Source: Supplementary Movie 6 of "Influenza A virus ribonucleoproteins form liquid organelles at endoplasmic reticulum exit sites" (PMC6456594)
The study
The authors film fluorescently tagged influenza A viral ribonucleoproteins (vRNPs: viral RNA coated with nucleoprotein and carrying the PB1, PB2 and PA polymerase) in living human cells. vRNPs are made in the nucleus, then exported and gather in the cytoplasm in spots called viral inclusions, whose nature and behaviour the authors study.

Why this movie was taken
It is part of a set testing cytoskeleton drugs, alongside solvent (DMSO) and nocodazole movies. A549 cells were infected with PR8 virus encoding PA-GFP (MOI 10), given 1 µM latrunculin A, which depolymerises actin, at 4 h post-infection, and one representative cell was filmed at 16 h post-infection. Single greyscale panel: brightness is PA-GFP, the tagged polymerase subunit; no separate marker for nucleus, membrane or actin. One frame every 2.0 s for 5 min; printed clock in min:s, 00:00 to 05:00. Scale bar 10 µm. The authors added a white box to mark a region of interest.

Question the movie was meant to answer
How do PA-GFP-labelled inclusions behave over minutes when actin is disrupted?

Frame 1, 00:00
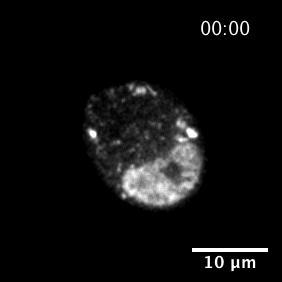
This lung epithelial cell is 16 h into influenza infection, with its nucleus still stocked with viral polymerase and its cytoplasm already holding viral inclusions. PA enters the nucleus, joins PB1 and PB2, and is assembled with viral RNA and nucleoprotein into vRNPs. From other work, exported vRNPs bind Rab11a membranes, and the inclusions are liquid-like sites where the eight genome segments are thought to meet (PMC10695400). PA-GFP reports the polymerase subunit, so nuclear signal may include PA not yet in vRNPs.

The PA-rich body pressed against one side of the cell is almost certainly the nucleus, and the hole inside it is probably a nucleolus that excludes PA. Elsewhere, faint small puncta fill the cytoplasm, while the brightest inclusions, about 1–1.5 µm, lie at the cell edge: a cluster beside the nucleus and a lone one across the cell. A looser, dimmer group sits at the pole opposite the nucleus. Export and accumulation have therefore occurred despite 12 h in latrunculin. The cell is compact, about 16 by 18 µm, as expected if it has lost the actin that keeps it spread; latrunculin also changes A549 shape severely in other work (PMC6946661), though actin is unlabelled here.

The test is whether these inclusions can still move, fuse or divide without intact actin, leaving microtubules, membranes and diffusion as candidate drivers. One still frame cannot show that.

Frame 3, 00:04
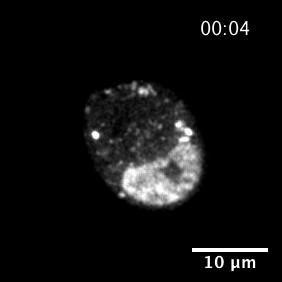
The inclusions remain mobile and change shape within seconds despite the latrunculin, so whatever moves them here probably does not depend on an intact actin network. Beside the nucleus, the largest inclusion shifts about 0.5 µm inward and joins, or at least touches, its flatter neighbour at 2 s. By 4 s the two are distinct again, the large one smaller and the neighbour brighter. That would fit vRNP material passing between them during brief contact, as liquid-like bodies can do, but overlap below the resolution limit or movement through focus could look the same.

At the opposite edge, the lone inclusion also moves about 0.4 µm inward and becomes rounder, perhaps through surface tension. The two inclusions move in opposing directions while the nucleus stays put, so cell drift cannot explain both. Microtubule motors, membrane movements or diffusion could. The faint cytoplasmic puncta rearrange too quickly to follow individually.

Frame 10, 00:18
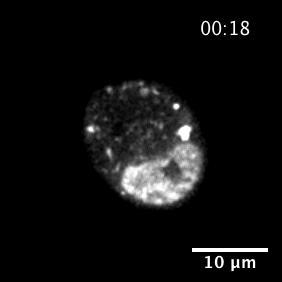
The inclusions beside the nucleus are coming together, so bringing vRNP material into contact here does not seem to need intact actin. At 4 s there are three. The upper two join into a dumbbell by 8 s while the one against the nucleus rounds up. The upper pair then nearly vanishes at 12 s, returns by 16 s as a bright round body touching the lower one, and by 18 s all form a single lumpy mass about 2 µm long. A liquid drop should smooth out next, whereas a tethered cluster would stay lumpy or separate.

The fading and return suggest movement through the focal plane, which weakens the earlier idea of material transfer at 2–4 s. The round inclusion that brightens in place about 3.5 µm away probably also came into focus.

Across the cell, the lone inclusion stretches at 8 s, moves about 1 µm outward, then lingers at the periphery, smaller. Such a short run followed by a stall would fit microtubule-based or membrane-linked transport, though neither is labelled.

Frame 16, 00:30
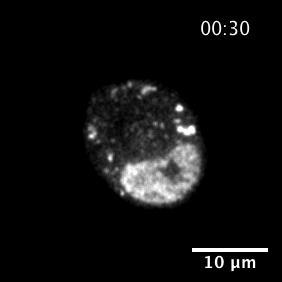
The vRNP mass beside the nucleus is pulled or rearranged faster than it can settle into one drop, still without intact actin. It changes outline in every frame, compacts into a fairly smooth oval by 26 s, then stretches by 30 s into a connected row of three lobes about 2.4 µm long. The test set at 18 s is therefore undecided: brief smoothing suits soft, liquid-like material, while the returning lobes suit inclusions held together by tethers or membranes, or a drop being pulled apart. Rotation through focus could mimic some of this.

The neighbouring round inclusion elongates at 22–24 s and is round again by 26 s, which fits surface tension acting within seconds. Across the cell, the lone inclusion opens into a crescent at 22 s, compacts, then looks dim and broken at 30 s. vRNPs clustered around a vesicle could look like this, but no membrane is labelled. Nuclear PA is steady, so this is local remodelling, not visible new export.

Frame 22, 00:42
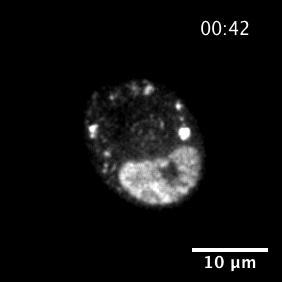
The vRNP mass beside the nucleus now gathers into one rounded body, the best evidence so far that inclusions can coalesce and relax like soft, liquid-like material without intact actin. Its three lobes merge into a tapered wedge by 34 s, a round head with a small inward bead remains at 38 s, and the bead is gone by 42 s, leaving a body about 1.6 µm across. Surface tension would drive such rounding over roughly 10 s. This favours a drop over a rigid tethered cluster, though an elongated mass turning end-on could look similar, and it must stay round to settle this.

The neighbouring inclusion is smaller and dimmer by 42 s, with a faint punctum between it and the large body. It may be shedding material or leaving focus. Across the cell, the broken inclusion brightens again from 34 s but is still lumpy at 42 s, which fits small vRNP clusters regathering or returning to focus. Nuclear PA is steady.

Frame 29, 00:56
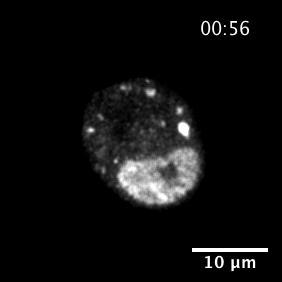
The large vRNP inclusion beside the nucleus holds together as one body while being deformed, which strengthens the case for true coalescence without intact actin. It does not stay round, though: it stretches into an oval about 2 µm long by 46–48 s and ends as a teardrop pointing toward the nucleus. Separate lobes do not return in this stretch, so the material is probably soft and cohesive, with something still pulling or squeezing it. Microtubule-linked membranes are one candidate, and tumbling of an elongated body is another explanation.

The neighbouring inclusion brightens again at 44–48 s, so its earlier dimming was probably a focus change rather than lasting loss. The two shorten their centre-to-centre spacing from about 3.6 to 2.5 µm by 56 s without touching, while the neighbour starts to dim once more.

Across the cell, the lumpy inclusion compacts by 44–46 s, then ends smaller and dimmer, either losing vRNPs or leaving focus. At the pole opposite the nucleus, an irregular inclusion rounds up by 52–54 s, as surface tension or a vesicle-shaped scaffold could produce.

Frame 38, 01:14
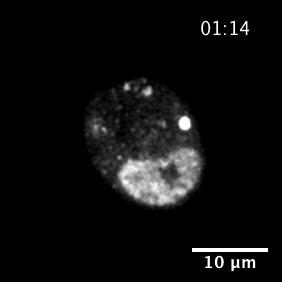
The large vRNP inclusion beside the nucleus again relaxes to a nearly round body after repeated deformation, strengthening the case for a soft, cohesive condensate that does not need intact actin. Its teardrop broadens by 62 s, compacts by 64 s, then stretches into a notched, two-lobed form at 68 s. The notch is gone by 72 s, and by 74 s the body is a smooth oval about 1.6 by 1.9 µm, moved about 0.8 µm away from the nucleus. Surface tension could restore it after pulling by microtubule-linked membranes, though tumbling is still possible.

The neighbouring inclusion, already dimming at 56 s, is only a pair of faint puncta by 58 s and does not regain its brightness by 74 s. It vanishes well before the notch appears and no contact is visible, so focus loss is likelier than merger.

Across the cell, a compact inclusion appears at 66–70 s between phases of hazy, scattered puncta. Such rapid switching fits movement through focus better than repeated assembly and dissolution. Nuclear PA is steady.

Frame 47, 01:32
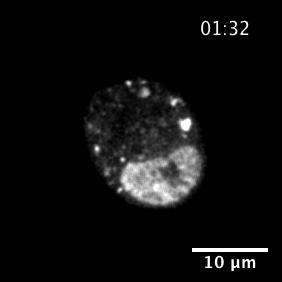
The large vRNP inclusion beside the nucleus keeps cycling between deformation and recovery without intact actin, staying cohesive while hardly moving overall. It draws out into a pointed spindle by 80 s, becomes angular at 84–86 s, is nearly round at 88 s, and is wedge-shaped again by 92 s with a faint punctum on its nuclear side. Local pulling, perhaps by microtubule-linked membranes, opposed by surface tension would fit. The spindle's points argue against simple tumbling of a smooth body, and the punctum could be shed or arriving vRNPs.

An inclusion brightens about 2.4 µm away at 84 s, is compact at 86 s, and by 92 s lies about 3.3 µm off with a thin extension along the cell edge. It appears close to where the neighbour vanished, so that neighbour probably left focus and has returned, although it could be a different inclusion.

Across the cell, the hazy cluster thins by 80 s, flashes back as one compact spot at 82–84 s and fades again, which fits passage through focus. Compact puncta appear closer to the nucleus at 92 s. Their source is unclear; with nuclear PA steady, they need not be newly exported.

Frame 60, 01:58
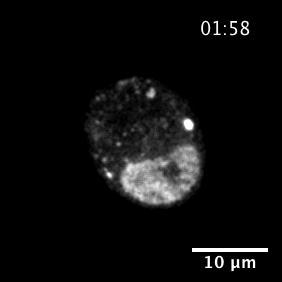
The large vRNP inclusion beside the nucleus still pulls itself back together after each deformation without intact actin, as a soft, cohesive condensate would, but its visible profile shrinks. It rounds up by 96 s and draws out toward the nucleus at 100 s. At 102 s it is dimmer and lumpy, and by 104 s it is compact again at about 1.2 µm² instead of 1.9. No sizeable piece is seen leaving, so a shift in depth is likelier than loss of vRNPs. It lies crosswise by 110 s and extends a short bud toward the nucleus at 114 s. By 118 s the bud is gone and a smooth oval of about 1.3 by 1.6 µm remains, so reabsorption by surface tension is likelier than fission, though a released piece could have left focus.

Its neighbour flattens into a bar at 96 s, fades, returns as a dot at 104 s, then dims without touching it, so the pair did not fuse in view.

Across the cell, the compact inclusion opens by 104 s into a faint curved chain about 3 µm long, then fades by 110 s. This could be vRNPs spreading along a membrane or microtubule, or dispersing. The bright punctum nearer the nucleus at 118 s cannot be traced to it.

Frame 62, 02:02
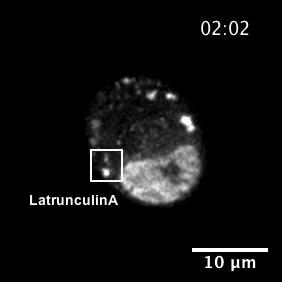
The inclusions stay mobile and deformable without intact actin, and the large vRNP body beside the nucleus is drawn out again. The smooth oval of 01:58 grows a small bud on its nuclear side by 02:00, and by 02:02 this is a distinct, still connected lobe, making the body about 2.5 µm long. Pulling on soft material, perhaps by microtubule-linked membranes, would fit. An inclusion docking from another depth is also possible, and only later separation or reabsorption can distinguish fission from another recoil.

On the opposite flank of the nucleus, the punctum now boxed by the authors changes from a tapered streak to a bright round body by 02:00, then shifts slightly, about 0.6 µm over the 4 s. A fainter punctum about 2 µm away stretches toward it, but they do not touch, so no fusion is visible yet.

The neighbour of the large inclusion reappears within 2 s, then elongates. Such abrupt brightening suggests return to focus rather than new assembly, especially with nuclear PA steady.

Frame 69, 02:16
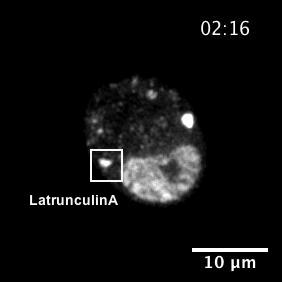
The boxed vRNP inclusion probably captures its fainter neighbour, so inclusions seem able to meet and coalesce without intact actin. Faint beads bridge the gap at 02:04, by 02:08 the bright body stretches toward the remaining punctum and touches it, and at 02:10 the two form one continuous arc about 2.5 µm long. By 02:12 this has shortened into a single elongated body. It then swings crosswise and is still a wedge about 1.6 µm long at 02:16, having moved about 1.2 µm toward where the punctum had been. Movement along that line would fit a shared microtubule or membrane track. The pair's summed signal rises by about 40% from 02:02 to 02:10, which fusion alone cannot do, so material also came into focus. The body has not rounded, so docking without full fusion remains possible.

The large inclusion answers the question left at 02:02: its lobe is drawn back by 02:08 with no fragment seen leaving, so recoil is likelier than fission. It tapers toward the nucleus at 02:12, notches at 02:14 and is a smooth oval by 02:16.

Its neighbour shrinks to a dot and fades by 02:14 without touching it, again probably through focus.

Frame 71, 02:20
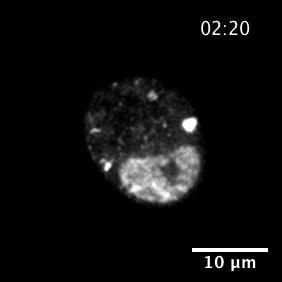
The boxed vRNP inclusion comes partly apart again, so the encounter that began at 02:08 now looks like reversible contact, or fusion followed by fission, rather than lasting coalescence. By 02:18 the wedge has become a bright, compact body with two faint puncta about 1–1.4 µm away, on the side facing the cell edge. By 02:20 the body is elongated and has shifted only about 0.3 µm, with a faint arm still reaching back toward one punctum's position. Small inclusions tethered through membranes or pulled along microtubules could join and part this way without intact actin. A dim punctum uncovered as the bright body turned would look similar.

Farther along the same edge, a round punctum draws out into a curved streak about 1.4 µm long, which fits vRNPs stretched along a membrane or track.

The large inclusion becomes angular, then a blunt, rounded triangle, shifting about 0.6 µm but staying whole, as before.

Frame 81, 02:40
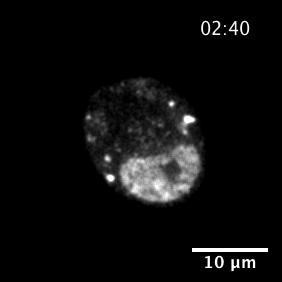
Both vRNP inclusions beside the nucleus now make and break connections, so pulling can apparently strain their cohesion without intact actin. The boxed body stays elongated with a faint arm to 02:26. At 02:28 it and a similar punctum lie about 1.4 µm apart, at 02:30 they close to about 0.9 µm, and at 02:32 a much brighter body appears about 1 µm farther along the edge with two faint puncta behind it. By 02:40 two round bodies lie about 2.6 µm apart. Separation, approach and separation again suit small inclusions tethered along a shared membrane or microtubule better than one clean fission, and the sudden brightening shows that focus also changed.

The large inclusion draws into a narrow bar by 02:34, then puts out a distinct bead toward the nucleus, about 1.4 µm from its centre and joined by a thin bridge at 02:38. By 02:40 the bead is fading beside a smaller wedge. This weakens my view that it always recoils whole, although bead and bridge may be leaving focus. The round inclusion about 3 µm away was visible by 02:26, before this thinning, so it is probably a returning neighbour, not a fragment. Nuclear PA is steady.

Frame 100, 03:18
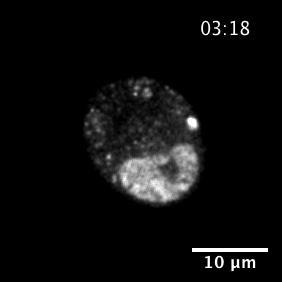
The large vRNP inclusion gathers back into one compact body, so cohesion again wins over whatever is pulling on it without intact actin. The attached material toward the nucleus is gone by 02:46, but one to three faint, separate puncta lie on that side at 02:46–02:54, so it may have shed small pieces while recoiling. A short arm points along the cell edge at 02:50, and a tail points toward the nucleus at 03:00; both are withdrawn. A smooth oval of about 1.2 by 1.7 µm remains against the cell edge at 03:18.

In the boxed region, the lower body is lumpy at 02:46, a bright bar at 02:48–02:50, two touching beads at 02:52 and two beads about 1.2 µm apart at 02:54. The outer bead then fades while the inner one rounds up by 03:00, so fission followed by focus loss fits better than re-fusion. The survivor is lost after 03:06, too abruptly for dissolution to be the likeliest cause.

Across the cell, puncta gather from 02:52 around a dark centre, forming a ring about 1.8 µm wide at 02:56–02:58 with one bright member that persists to 03:08. vRNPs on a vesicle could look like this, as could a chance arrangement. At the pole opposite the nucleus, a loose cluster persists without compacting.

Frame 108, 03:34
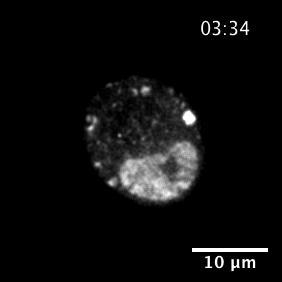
The boxed vRNP inclusion is back beside the nucleus as a bright, elongated body by 03:20, which supports focus loss rather than dissolution at 03:12. It narrows to a teardrop at 03:24, is nearly round by 03:26, then flattens and dims to a wedge by 03:34. This again fits soft material deforming and recovering without intact actin, though its final dimming may be another drift out of focus.

Across the cell, hazy puncta resolve into a curved, beaded outline by 03:28 and a brighter hook about 2 µm long by 03:34. vRNPs lining a vesicle or curved membrane could form this hollow arrangement better than a simple drop, but no membrane is labelled. At the pole opposite the nucleus, the largest member of the loose cluster changes from a hollow-looking patch to a short bar and then a compact body, so my remark that this cluster does not compact no longer holds fully.

The large inclusion stretches crosswise at 03:24, is rounder by 03:26, and stays whole while shifting about 0.8 µm away from the nucleus.

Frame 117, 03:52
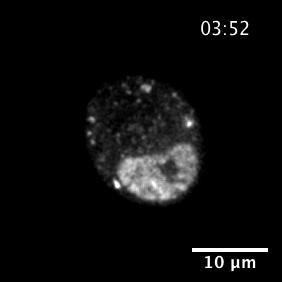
The large vRNP inclusion again recovers its round shape within seconds without intact actin, then all but disappears from view. It is drawn out along the cell edge at 03:36, round by 03:40, wedge-shaped at 03:44 and round again by 03:46, which fits repeated pulling opposed by surface tension. By 03:48 it flattens, at 03:50 a small bead sits on its nuclear side about 1 µm from its centre, and by 03:52 only a spot under 1 µm across remains in faint haze. About half the local PA-GFP signal is lost within 6 s. The nucleus and other inclusions stay sharp, so this is the inclusion's own change of depth or a loss of material, not a shift of the whole cell. Movement out of focus is likelier than dissolution, but the bead leaves some shedding possible.

The boxed inclusion does the reverse, going from a dim smear at 03:36 to a bright round body by 03:40, so its earlier dimming was probably focus too. It then elongates beside the nucleus and changes orientation.

Across the cell, the beaded hook splits into two groups by 03:36–03:40 and ends as three separate puncta spread over about 3 µm of cell edge. Parting along the former curve suits vRNP clusters on a membrane that is stretching or fragmenting, though a tilting structure could look similar.

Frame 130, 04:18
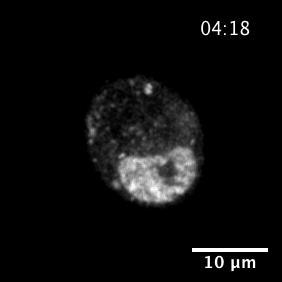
Part of the large vRNP inclusion reappears: by 04:00 a dim, lumpy body lies at the cell edge, it nearly vanishes at 04:06, and by 04:10 a bright round body about 1 µm across is there. This suits cohesive, soft material moving in depth without intact actin, but only about half of the signal present at 03:46 has come back, so some vRNPs may be elsewhere. A faint punctum on its nuclear side at 04:00–04:04 could be shed or separate. By 04:14 only broad, diffuse haze remains there, so the inclusion has probably changed depth again, although dispersal cannot be excluded. The boxed inclusion likewise cycles between bright and dim while staying beside the nucleus.

At the pole opposite the nucleus, the compact inclusion is already two-lobed at 03:54, turns, and is still a touching pair about 0.6 µm apart at 04:18, so this one has not relaxed into a single drop and may be tethered or dividing.

Small puncta appear against the cytoplasmic face of the nucleus from about 04:02, two about 1.6 µm apart at 04:10, then a short bar at 04:18. They could be newly exported vRNPs or cytoplasmic ones passing by; none is seen leaving the nucleus. Faint puncta also align briefly across the cytoplasm at 04:10–04:14, perhaps along a microtubule.

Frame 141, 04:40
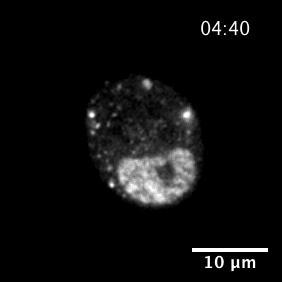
At least part of the large vRNP inclusion still holds together without intact actin: where only haze remained at 04:14, a bright round body about 1.2 µm across is back by 04:40. A blurred patch persists there from 04:26 to 04:36 and then sharpens within 4 s, which fits refocusing of a surviving inclusion better than dispersal and reassembly.

The boxed inclusion flares as a tapered body at 04:22, is barely visible by 04:26, and returns as a small bright spot at 04:40, again probably through depth changes.

At the pole opposite the nucleus, the touching pair becomes one tapered body by 04:40, about 0.7 µm nearer the cell edge. Fusion is possible, but it alternates between one and two lobes, so rotation is too.

Across the cell, beads form a loose ring at 04:22–04:26, then compact puncta brighten by 04:32, perhaps vRNPs gathering on a membrane. One punctum stays against the nucleus until 04:28 and shows there again at 04:34, while a second, separate one brightens about 1 µm farther out from 04:24 and dims by 04:36. No punctum is seen moving from one position to the other, so this is not visible export; with nuclear PA steady, their origin remains unknown.

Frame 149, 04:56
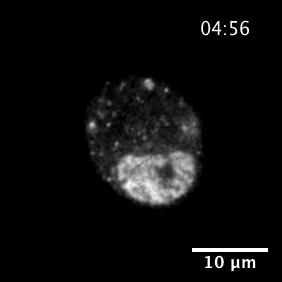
The vRNP inclusions keep changing shape and depth without intact actin right up to the end. The large inclusion stretches from a round body into a bar about 2.4 µm long at the cell edge by 04:42. By 04:44 its brighter end lies toward the nucleus, and at 04:46 a sharp spot remains where that end was, with haze in place of the rest. The spot then shifts about 1 µm inward by 04:50. Because spot and bar are continuous, the inclusion may have drawn out and left a fragment, though a faint punctum was already there at 04:40 and the rest may simply have left focus, as it has before.

Across the cell, the compact punctum and its neighbouring beads become a branched cluster at 04:46, gather into a dimmer body by 04:50, draw into a streak at 04:54 and end as one small round spot. Clustered vRNPs pulled along a membrane or microtubule would fit, but so would several separate inclusions drifting through focus.

At the pole opposite the nucleus, the tapered body stays in one piece but slightly two-lobed, so fusion remains possible without clear rounding. The boxed inclusion dims again, while nuclear PA is steady.

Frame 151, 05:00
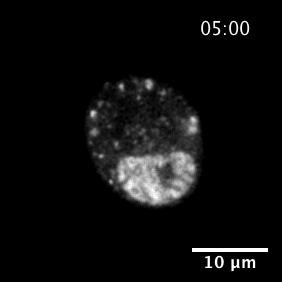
The vRNP inclusions end the five minutes still mobile and deformable, so their motion and shape recovery probably do not require intact actin. Residual filaments were not measured, and the solvent control is needed to judge whether speeds changed. The large inclusion's haze becomes a denser patch by 04:58, then two touching lobes about 1.3 µm apart along the cell edge at 05:00. Its material is thus still in place, though dimmer than the single body of 03:46, and whether the lobes are fusing, dividing or tethered remains open.

Across the cell, the round spot dims and lengthens at 04:58 while a bright punctum appears about 2 µm farther from the nucleus. Both then shift about 0.5 µm toward it. Gathering of the faint puncta nearby, or refocusing, is likelier than fission, since no bridge is seen.

At the pole opposite the nucleus, the inclusion remains one slightly lobed body, and the boxed inclusion sharpens to a small spot. Nuclear PA stays steady. Overall, repeated recovery of shape favours soft, cohesive material pulled by something unlabelled. Microtubule-linked membranes are one candidate and the ER another, since in other infected cells inclusions contact the ER as they fuse, divide and slide (PMC10695400). Complete fusion or fission was never secured here.

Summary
In influenza infection, PA enters the nucleus and joins the polymerase. vRNPs are exported and, from other work, gather with Rab11a membranes into liquid-like inclusions near the ER (PMC10695400). In this rounded, latrunculin-treated cell, nuclear PA-GFP stayed within about 10% with no net fall, so the changes look like cytoplasmic remodelling rather than visible new export.

Beside the nucleus, several inclusions gathered into one body between 00:04 and 00:42. It was then repeatedly drawn out and rounded again within seconds (01:14, 01:58–02:16, 03:36–03:46), once putting out a bridged bead (02:38). From 03:50 it lost about half its signal, flickered through partial returns (04:10, 04:40), and ended two-lobed and dimmer at 05:00. Depth change is likeliest, but some loss is possible. The boxed inclusion joined a fainter punctum in one arc at 02:10, was parting by 02:18, and later appeared as two or three bodies (02:28–02:54), of which one stayed in view. Across the cell, looser clusters formed chains, rings and hooks, then separate puncta (01:44, 02:56, 03:34–03:52). Cohesion seems to oppose pulling, perhaps by membranes linked to microtubules or the ER, though neither is labelled.

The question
Under latrunculin, inclusions persist, move, change shape within seconds, make and break contacts, and often round up again. The clearest evidence is the gathering at 00:30–00:42 and the recoil at 02:02–02:16. The boxed sequence at 02:08–02:54 suggests fusion and fission, but tethered inclusions or changing focus could look the same, because the signal also rose as they met.

The companion movies support this. After 1 min the cytoplasmic pattern kept about 0.6 of its 2 s correlation here, about 0.5 in the DMSO cell and over 0.8 in the nocodazole cell; after 2 min, about 0.5, 0.3 and 0.8. Inclusions therefore rearrange here nearly as fast as in the control, and much faster than without microtubules. In other A549 work with another H1N1 strain, 1 µM latrunculin A left PA-GFP puncta moving, slightly faster than in controls, while nocodazole slowed them without stopping them (PMC6946661). Intact actin is probably not needed, and microtubules probably contribute. Limits: one cell per condition, apparently one optical plane, and no actin marker.

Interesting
The largest inclusion deforms constantly, yet until 03:46 stays within about 2 µm of its starting place at the cell edge, and its later returns lie within about 3 µm. It may be tethered to membrane. I am fairly sure of the confinement, but the tether is a guess. Tracking in 3D with Rab11, ER and plasma-membrane markers would test it.

Some inclusions look hollow or curved, such as the ring at 02:56 and the beaded hook at 03:34 that parts into three puncta by 03:52. vRNPs may coat a vesicle or curved membrane rather than fill a drop. My confidence is low to moderate, because separate puncta can line up by chance. Super-resolution or correlative electron microscopy would decide.

The nucleus remains rich in PA at 16 h, nearly as bright as the inclusions. It is similar in the nocodazole cell, but only about 0.3 as bright as the inclusions in the DMSO cell. This could be polymerase still replicating, unexported vRNPs or surplus free PA, and one cell each cannot separate a drug effect from cell-to-cell variation. Staining nucleoprotein and viral RNA, or photobleaching nuclear PA-GFP in many cells, would help.

